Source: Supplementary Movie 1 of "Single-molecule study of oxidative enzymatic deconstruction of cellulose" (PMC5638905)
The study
The authors use real-time atomic force microscopy (AFM) in liquid to watch single enzyme molecules on cellulose nanocrystals. They study oxidative enzymes (LPMOs) from Neurospora crassa and a hydrolytic cellulase, CBH I, purified from the fungus Trichoderma reesei.

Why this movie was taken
It is part of the reference observations of CBH I, made to test the set-up and its time resolution before LPMO is analysed. There are no cells and no fluorescent labels. Rod-shaped nanocrystals made from filter paper (on average about 127 nm long and 17 nm wide) lie on flat graphite in pH 5 buffer, and CBH I is added by rinsing it in. It is a single greyscale panel; in AFM images like this, brighter normally means higher. On graphite, CBH I averages about 2.8 nm in height. The authors distinguish a crystal's top surface from its side walls. Seven consecutive images, 1 per second, with a printed clock from 0 to 6 s. Scale bar 10 nm.

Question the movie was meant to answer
Can individual CBH I molecules be seen at a cellulose nanocrystal, where are they, and what, if anything, do they do over a few seconds?

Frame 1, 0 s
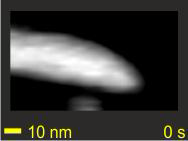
This is a two-part system: a cellulose nanocrystal, made of tightly packed parallel glucan chains, and CBH I, the enzyme that digests it. From other work, CBH I is known to grip cellulose with a small binding module joined by a linker to a catalytic domain. That domain threads one chain, from its reducing end, through a tunnel and cuts off cellobiose units as it advances. High-speed AFM on highly crystalline algal cellulose gave about 5 nm per second, but optical tweezers on filter-paper cellulose only 0.1–0.8 nm per second (PMC4682103), and most molecules tracked on bacterial cellulose never moved measurably (PMC8390518). Six seconds could therefore catch binding, stalling or release, and sliding only if it is fast.

At the start, one tapering end of a crystal lies on the graphite, with about 80 nm of its length in view; the rest runs out of the scan. Its top is the highest surface, falling away at the side walls, and its apparent width of nearly 30 nm probably includes broadening by the tip. The slight relief along the top cannot be assigned to enzyme. A much lower body, partly cut off by the scan edge, sits about 5 nm from the side wall. It is low enough for CBH I on graphite, but nearly 20 nm across, so a pair of molecules or a cellulose fragment would also fit. Nothing yet shows binding or hydrolysis.

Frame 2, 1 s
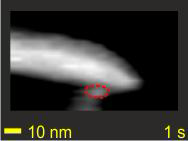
A CBH I molecule has probably docked on the crystal's side wall. A low body, which the authors circle, now touches the wall about 25–30 nm from the tapered end, where a gap lay a second ago. It stands well below the crystal's top, as an enzyme resting beside the crystal would.

The neighbouring material at the scan edge is still there but fainter and broken into streaks, as expected if loosely held protein shifts while the tip scans it. The docked molecule may therefore have come from that body, a move of roughly 10 nm, which would favour a pair or cluster there; arrival from solution, or a push by the tip, is equally possible. Contact alone does not show that a chain has entered the catalytic tunnel.

The crystal's end looks sharper and its far flank lower, but losing that much cellulose in one second is far beyond one CBH I, so tip or scan variation is likelier.

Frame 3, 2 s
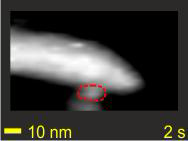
The probable CBH I molecule stays at the crystal's side wall for a second consecutive image, so the contact outlasts a brief collision. Its centre now lies about 3 nm farther from the tapered end, while the crystal's tip has not shifted that way. Sliding while digesting a chain could produce such a step, since other work reports several nanometres per second, but so could a weakly held enzyme rocking on its linker, a nudge from the tip, or uncertainty in locating so blurred a body.

The neighbouring body at the scan edge also remains, now smoother and almost merging with the docked one. Two or more proteins side by side fit this best, though a cellulose fragment is still possible.

A small raised spot, about 6 nm long, appears on the crystal's far flank. It may be another CBH I, but one image cannot exclude scan noise. The crystal's end is blunt again and its far flank fuller, so the earlier sharpening was not cellulose loss.

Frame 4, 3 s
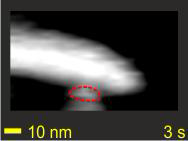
The probable CBH I molecule keeps its contact with the side wall for a third image and again lies farther from the tapered end, by about 5 nm along the wall. The crystal's tip has edged 1–2 nm the other way, so whole-image drift does not explain it. Two steps in the same direction, at 3–5 nm per second, strengthen the case for sliding along a chain. If so, that chain's reducing end would probably face the tapered end. Still, the outline is the authors', the body is blurred, and tip dragging or rocking on the linker could produce steps this small.

The neighbouring body has broadened at the scan edge without a matching shift and almost fuses with the docked molecule, so crowding or exchange between proteins could mimic movement.

The raised spot on the far flank has gone from its place, leaving brief contact or noise as explanations. A low bulge now stands out about 6 nm from that same flank where the crystal leaves the scan. It may be another CBH I resting beside the crystal, though one image cannot separate this from scan noise. The crystal's brighter top and ragged end probably reflect scan variation, not digestion.

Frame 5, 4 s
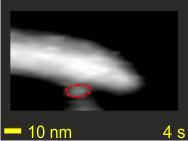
The probable CBH I molecule keeps hold of the side wall for a fourth image, but its progress along the crystal is now doubtful. Its centre lies about 3.5 nm farther from the tapered end, yet the crystal's tip has moved about 2 nm the same way, so only 1–2 nm of that may be travel along the wall. An enzyme that had slowed or stalled would fit as well as continued sliding, as would rocking on the linker. If the small remainder is hydrolysis, it means about one or two cellobiose units released in this second, and losing part of one chain would be too shallow to see here.

Much of the change is narrowing: the trailing side of the outlined body retreats about 5 nm, while its leading side gains only about 2 nm, no more than the tip's own shift. The neighbouring material stays at the scan edge, fainter and streaked, so the pair is not simply drifting together, though protein exchange or tip dragging remains possible.

The low bulge beside the far flank has gone, leaving brief contact or scan noise as its explanations. The crystal's dimmer top and trimmed far flank probably reflect scan variation again.

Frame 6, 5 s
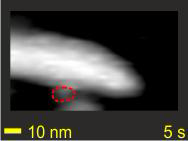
The probable CBH I molecule keeps to the side wall and appears to take its longest step, about 8 nm farther from the tapered end. Both ends of the outlined body advance, by about 7–9 nm, so narrowing does not explain the step, and the crystal's tip moves only about 1 nm along its length. Four outlined displacements run in one direction, roughly 19 nm in all, which favours sliding along the wall. If this is processive hydrolysis, it means about eight cellobiose units per second. That fits the wide spread seen by high-speed AFM on algal cellulose but is about ten times the fastest runs measured on filter-paper cellulose (PMC4682103), so digestion at this rate is doubtful.

Identity is less certain too. The near flank of the crystal spreads 2–4 nm toward the neighbour along its whole length, so part of what is circled may be blurred wall. The circled body is fainter, low material remains where it lay a second ago, and the neighbour brightens and extends about 5 nm the same way. A second protein taking over the contact, or tip dragging, could mimic a jump.

A low bulge lies against the far flank at the scan edge again, where one stood at 3 s. Its return favours something loosely held there, perhaps another CBH I, over pure noise. No loss of cellulose is resolved.

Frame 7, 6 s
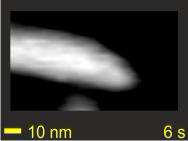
The probable CBH I molecule has lost its contact with the side wall: the wall where it was circled is now almost smooth, and the authors mark no molecule. Contact was seen from 1 to 5 s, so it lasted at least four seconds and less than six. The enzyme may have desorbed or rejoined the neighbouring body, which persists as a separate low dome; the tip may also have knocked it loose. If it had been digesting over the whole outlined path, release would end a run of at most about 19 cellobiose units.

The crystal shifts about 4 nm away from the neighbour, widening the gap, but a molecule holding the wall should have moved with it. Because the body vanished just after fading, the 8 nm step at 5 s is now weaker evidence of sliding.

The far-flank bulge has largely gone too, so whatever lies there, its contact is only intermittent. The crystal keeps its overall form. The movie supports brief, probably moving contact, but does not show hydrolysis.

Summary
CBH I is known from other work to grip cellulose with a binding module, thread one glucan chain through its catalytic tunnel and cut off cellobiose as it advances. Here, one tapering crystal end lay on graphite with a low body, probably one or more CBH I molecules, about 5 nm from its side wall (0 s). By 1 s a probable CBH I molecule touched that wall, having come from the neighbouring body, from solution or by a push from the scanning tip. It stayed in contact through 5 s while its outlined position moved away from the tapered end, by about 3, 5, 3.5 and then 8 nm, roughly 19 nm in all; about half or more of the step at 4 s may be the crystal's own shift. Sliding along a chain would explain the trend, although protein exchange or tip dragging could mimic it. At 6 s the contact was gone, while the neighbouring body remained. A low bulge came and went at the far flank (3 and 5 s). The crystal kept its overall form, its changing flanks and top fitting scan variation better than cellulose loss.

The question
The movie answers this partly. A body that the authors circle as CBH I can be followed at the side wall from 1 to 5 s; it is absent at 0 and 6 s. Its lowness fits CBH I, but an outline 14–18 nm long, blur and the touching neighbour leave a single molecule only probable. The binding site is clear, and no lasting molecule is resolved on the crystal's top. The 2 and 3 s frames give the clearest one-way movement; the 4 s step is close to the crystal's own shift, and the 5 s step is weak because the body was fading and the wall itself blurred outward. The contact lasted between four and six seconds, within the under-15-second stays of most CBH I molecules on algal cellulose (PMC6969433). Sliding is plausible, but hydrolysis is not shown: neither chain removal nor product is visible.

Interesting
First, every outlined displacement ran away from the tapered end, at uneven and high speed. This could mean a chain with its reducing end toward that end, and a brief stall near 4 s. Yet optical tweezers on filter-paper cellulose gave only 0.1–0.8 nm per second (PMC4682103), so much of the motion may be rocking, exchange or dragging. I am moderately confident of the direction, less of the cause. Many tracks at faster frame rates and several scan directions and forces, compared with a catalytically inactive CBH I, would test it.

Second, the neighbouring body stayed beside the contact site and extended the same way at 5 s. It could be a protein cluster that supplies or exchanges enzyme, or a cellulose fragment. In the authors' second movie, a similar body rests beside a crystal for over a minute while bright spots come and go on the crystal, so such bodies can be long-lived bystanders. Confidence is low; a wider scan, enzyme-free controls and lower enzyme doses would help.

Third, contact ended partway along the wall, although the crystal continues beyond the scan. The enzyme may have met an obstacle, or never threaded a chain. On bacterial cellulose most processive runs ended in a stall and only 23% in release (PMC8390518), which makes a run ending directly in release possible but not the usual case. Confidence is low, since the tip may have dislodged it. Comparing contact times across scan forces, and between intact enzyme and its isolated catalytic domain, would test this.

